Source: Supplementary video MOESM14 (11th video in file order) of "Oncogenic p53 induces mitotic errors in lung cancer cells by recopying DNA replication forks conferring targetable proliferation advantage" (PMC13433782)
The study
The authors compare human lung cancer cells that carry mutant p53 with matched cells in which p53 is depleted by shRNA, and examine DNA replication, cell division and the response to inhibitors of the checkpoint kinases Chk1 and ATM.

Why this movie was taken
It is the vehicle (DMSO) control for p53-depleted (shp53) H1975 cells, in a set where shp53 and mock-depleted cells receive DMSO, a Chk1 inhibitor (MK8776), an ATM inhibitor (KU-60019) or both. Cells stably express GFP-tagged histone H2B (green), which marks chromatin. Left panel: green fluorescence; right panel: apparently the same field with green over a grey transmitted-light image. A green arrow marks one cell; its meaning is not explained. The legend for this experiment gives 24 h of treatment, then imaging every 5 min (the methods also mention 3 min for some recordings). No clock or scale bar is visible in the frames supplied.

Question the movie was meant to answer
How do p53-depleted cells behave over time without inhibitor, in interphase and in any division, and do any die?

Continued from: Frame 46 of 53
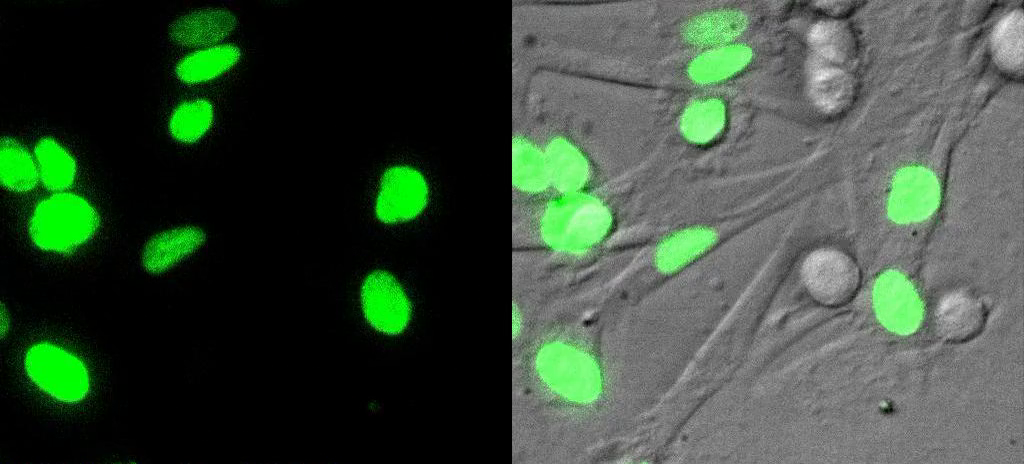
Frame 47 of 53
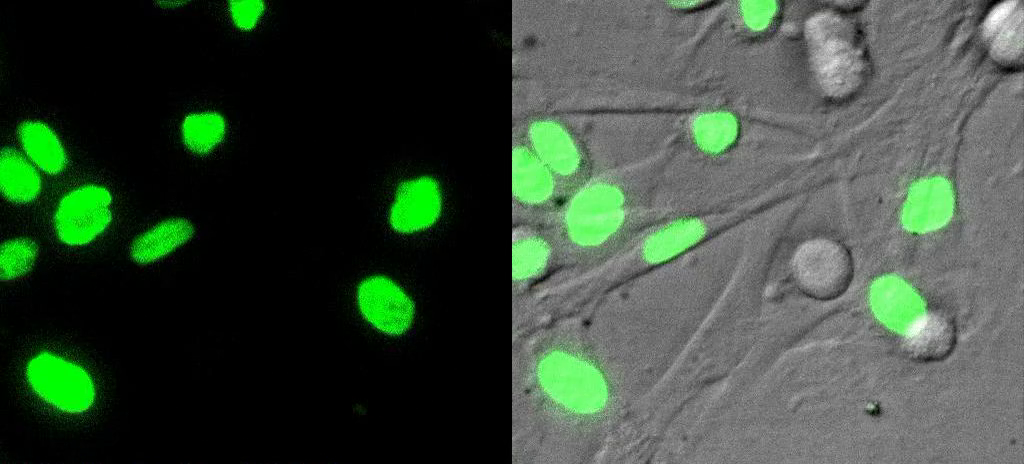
The p53-depleted cells continue crawling in interphase, and no labelled cell divides or fragments its chromatin. The bright mass near the left edge becomes more compact and shows a notch in its rim, with a paler zone running inward. This fits two overlapping nuclei shifting against each other, but a single deeply folded nucleus is equally possible. Prometaphase remains unlikely because its cell has not clearly rounded, though saturation limits what can be read inside. The neighbouring nucleus becomes a smooth oval, and the two upper nuclei move apart toward the top edge, as expected of motile, separate cells.

Among cells without detectable H2B-GFP, the smooth sphere at centre right stays round, consistent with continuing mitosis, and has not cleaved. The two touching spheres near the top now form one broad, granular, elongated body. Pressed-together daughters, failed cytokinesis or blebbing neighbours could all look like this. The uneven sphere at the right now lies against a labelled oval nucleus, which probably belongs to a separate spread cell.

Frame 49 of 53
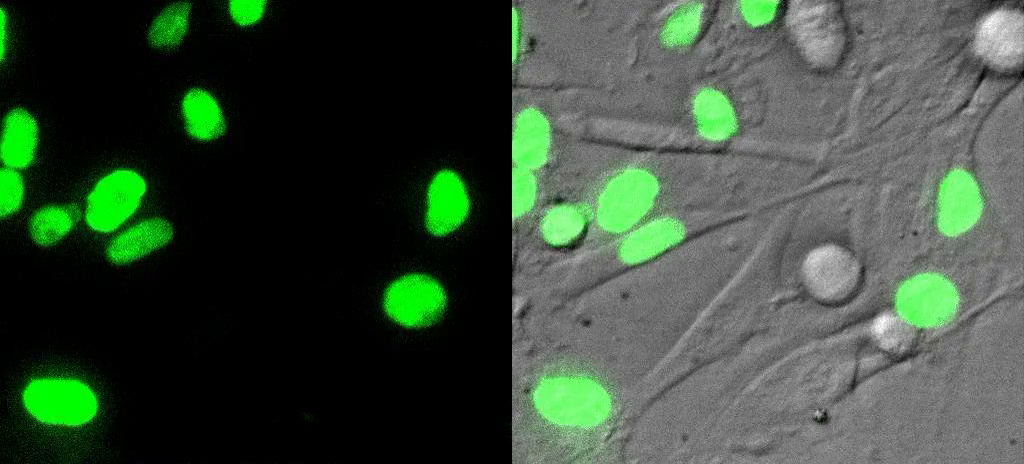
A dim labelled p53-depleted cell at the left edge becomes a new candidate for mitosis or death. Its nucleus, partly cut off in frame 47, is in full view by frame 48 as a compact, uneven chromatin body in a small refractile round cell. A fainter H2B-GFP patch beside it persists in frame 49. Shrinkage with a chromatin-containing bleb would suggest early apoptosis, but a rounded mitotic cell, a recent daughter or a neighbour's out-of-focus nucleus is also possible. There is no plate or clear set of fragments.

The bright nucleus nearby smooths into a bean, then an oval with a small pale spot, further favouring interphase.

Among unlabelled cells, the centre-right sphere has stayed round since frame 45, longer than the labelled divisions took to progress from condensed chromosomes to separation. Slow mitosis or loss of adhesion could explain this. The uneven sphere shifts around the labelled nucleus, confirming separate cells, and gets smaller beside thin processes; shrinkage or partial respreading is possible. The elongated upper body remains ridged and undivided.

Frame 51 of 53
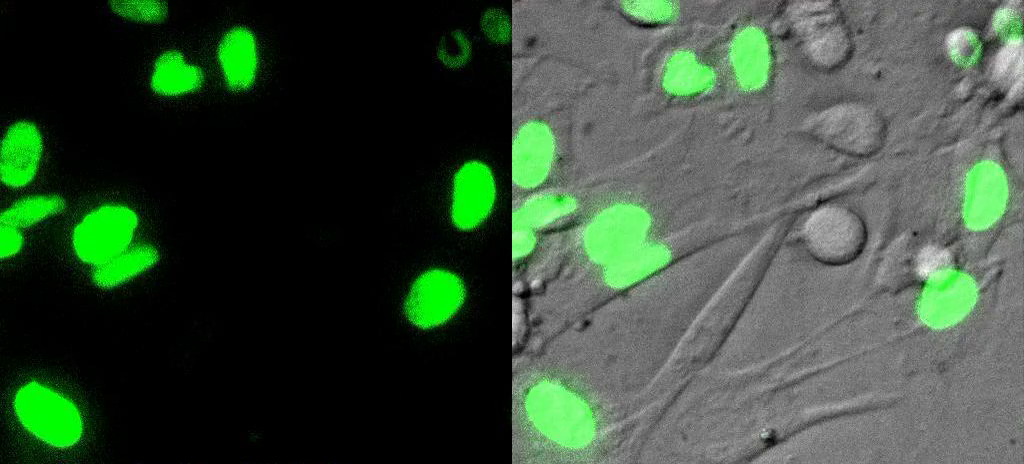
Two small, dim H2B-GFP-labelled nuclei come into view together near the upper right edge in frame 51, and they look more like new daughters than a dying cell. One has chromatin drawn into an open ring inside a small refractile sphere; the other is a smoother oval close by in a similar small cell. Their areas and brightness are close to those of the third division's daughters soon after separation, which also had holes in their chromatin, as telophase chromatin often does around a spindle pole. Apoptotic chromatin condensing against the nuclear envelope can also form a ring, and bleb-like bodies lie nearby, so death is not excluded. Their origin was not seen.

The dim left-edge cell elongates by frame 50 and keeps an intact, smooth nucleus, so early apoptosis now looks unlikely there. Respreading after an unseen division or a temporary retraction fits better. Near the top, one labelled nucleus progresses from oval to notched to heart-shaped without its cell clearly rounding, which favours folding but leaves early mitosis possible. The bright left mass turns scalloped again, probably through overlap or deformation.

Two cells stay round unusually long. The unlabelled centre-right sphere still has not cleaved, and another rounded cell, partly cut off at the upper right edge, had been present since frame 43 and remained through frame 50. Mitotic delay or loss of adhesion could explain both. Above the centre-right sphere another unlabelled cell thickens into a teardrop, perhaps beginning to round.

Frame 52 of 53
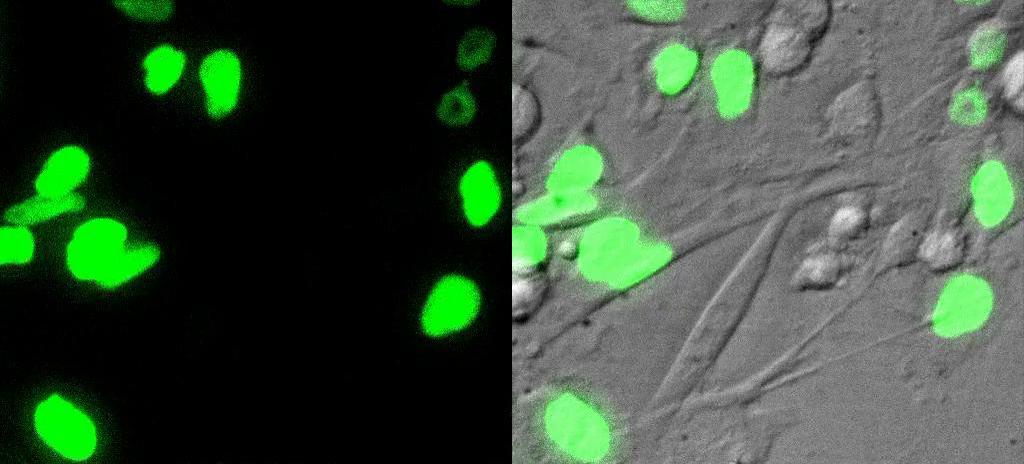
The unlabelled sphere at centre right finally breaks its long rounded state. In its place lie two small, lumpy, refractile bodies close together. Late cytokinesis would explain this, since earlier unlabelled spheres also cleaved, blebbed and respread. That would mean a slow mitosis rather than a permanent arrest. Apoptotic fragmentation after prolonged rounding is equally possible, because both bodies look small and uneven and their chromatin is unseen; respreading or further shrinkage would decide.

The small ring of H2B-GFP now fits a daughter nucleus better than death. It becomes a closed ring around one dark hole in a flatter, less refractile cell, and it grows larger without fragmenting. The similarly dim oval beside it also enlarges, as sister nuclei do when they import protein and decondense. A thin tail of chromatin projects from the ring toward this neighbour. A lagging arm or the remains of a chromatin bridge between sisters could make such a tail, as could a tug on a soft nucleus, but their division was not seen.

The teardrop cell flattens instead of rounding, and the heart-shaped nucleus loses most of its notch, favouring reversible folding over mitotic entry.

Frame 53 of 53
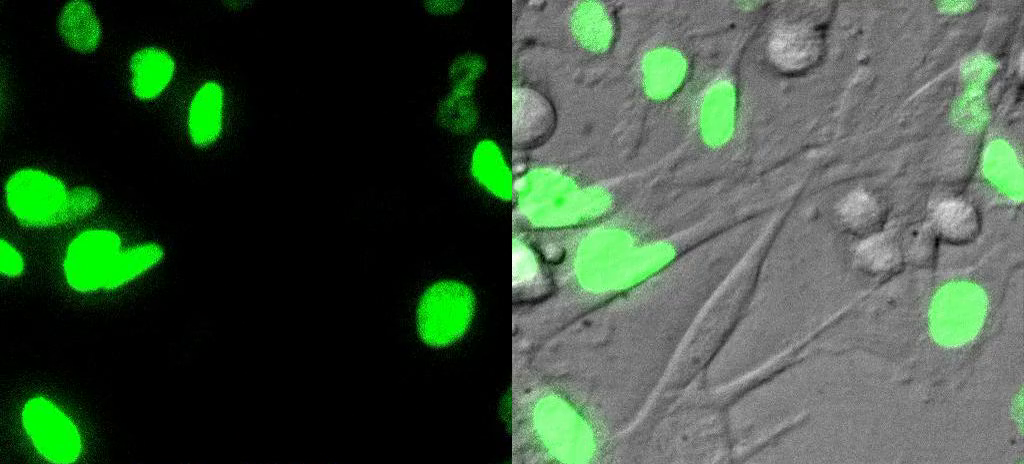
The H2B-GFP-labelled p53-depleted cells end the film in interphase, and the small ring keeps looking like a recovering daughter nucleus. Its chromatin dims around several dark spots, probably nucleoli or folds, and now joins the similar dim nucleus through a broad neck on the side where its tail pointed. Sister nuclei decondensing after an unseen division with a chromatin bridge would fit, but simple overlap of two neighbours remains possible.

Among unlabelled cells, the two lumpy bodies at centre right round into smoother, similar-sized spheres instead of breaking up. This favours late cytokinesis over apoptosis, though their chromatin is unseen and neither has respread. The uneven sphere beside them also persists, weakening progressive shrinkage.

At the left, a dim elongated nucleus slides partly behind a bright oval one, showing how overlap creates false lobes.

Across the film, all four arrowed cells separated their chromatin into two masses, several barely labelled cells also cleaved, and no labelled cell clearly fragmented its chromatin. Untreated p53-depleted cells can therefore divide and migrate, although cells leaving view, saturation and unlabelled neighbours could hide some deaths.

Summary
These H1975 cells lack most of their mutant p53, but with only DMSO their checkpoint kinases should remain available. H2B-GFP shows interphase cells crawling and repeatedly entering mitosis. The four arrowed cells each made two daughters, with separation first seen in frames 3, 13, 23 and 28. In the last three, condensed chromosomes were seen for only two or three frames beforehand. The second formed a narrow plate in frame 12, and the fourth still had a projecting arm in frame 27. Bipolar separation fits a satisfied spindle checkpoint, cohesin cleavage and falling Cdk1 activity. Barely labelled neighbours also cleaved, one in frames 1–4 and two in frames 26–29. Most daughters that could be followed respread with smooth nuclei within a few frames; the first division's remaining daughter stayed small and became lobed before leaving. From about frame 32, labelled cells mostly stayed in interphase, their nuclei bending and recovering. Substrate specks stay fixed, so the crawling is real. At a nominal 5 min per frame the film would span about 4.3 h, but rounding to division takes about 30 min in RPE1 cells (PMC4946878), so two or three frames suggest wider spacing and durations in minutes are unsafe.

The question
Largely answered for division, less so for death. Without inhibitor, p53-depleted cells crawl in interphase, enter mitosis and divide into two: frames 1–4, 10–15, 20–24 and 24–31 show this clearly. No thick chromatin bridge or mitotic arrest was seen in the arrowed cells. In the matched mock-depleted DMSO movie, one arrowed division leaves a separate chromatin fragment beside a daughter and another shows strands between its separating masses, so such errors can be seen under these conditions. The arrowed p53-depleted divisions look cleaner, but a few chosen cells cannot give an error, division or death rate. Some unarrowed cells stayed round much longer: a large, weakly labelled one at the left edge (at least frames 28–34), one at the upper right edge (frames 43–50) and an unlabelled one (frames 45–51) that then became two. No labelled cell visibly died. The small refractile cell in frames 32–35 left view unresolved. Saturation, overlap, cells leaving view and unlabelled cells limit this conclusion.

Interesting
Sisters respread unequally. After the second division, one daughter stayed compact through frame 18 while the other spread and crawled. Unequal adhesion or inherited damage could explain this. The difference is clear, its cause unknown. Track many sister pairs with paxillin and 53BP1 reporters.

Interphase nuclei deform and recover. The mid-field nucleus became lobed, smooth, knobbed and smooth again between frames 36 and 44. Soft lamina under cytoskeletal force is probable, overlap possible. Confocal lamin A/C imaging, with and without myosin inhibition, would test this.

The dim pair with holes in their chromatin (frames 51–53) are probably new sisters: their size matches the third division's daughters, and both grow. A tail projects from one toward the other in frame 52, and a neck joins them in frame 53. A chromatin bridge is possible, but no division was seen and overlap could mimic it. Higher-resolution 3D imaging with a nuclear-envelope marker, plus PICH or BAF staining, would separate these, and scoring many divisions with and without p53 depletion would show whether p53 matters.

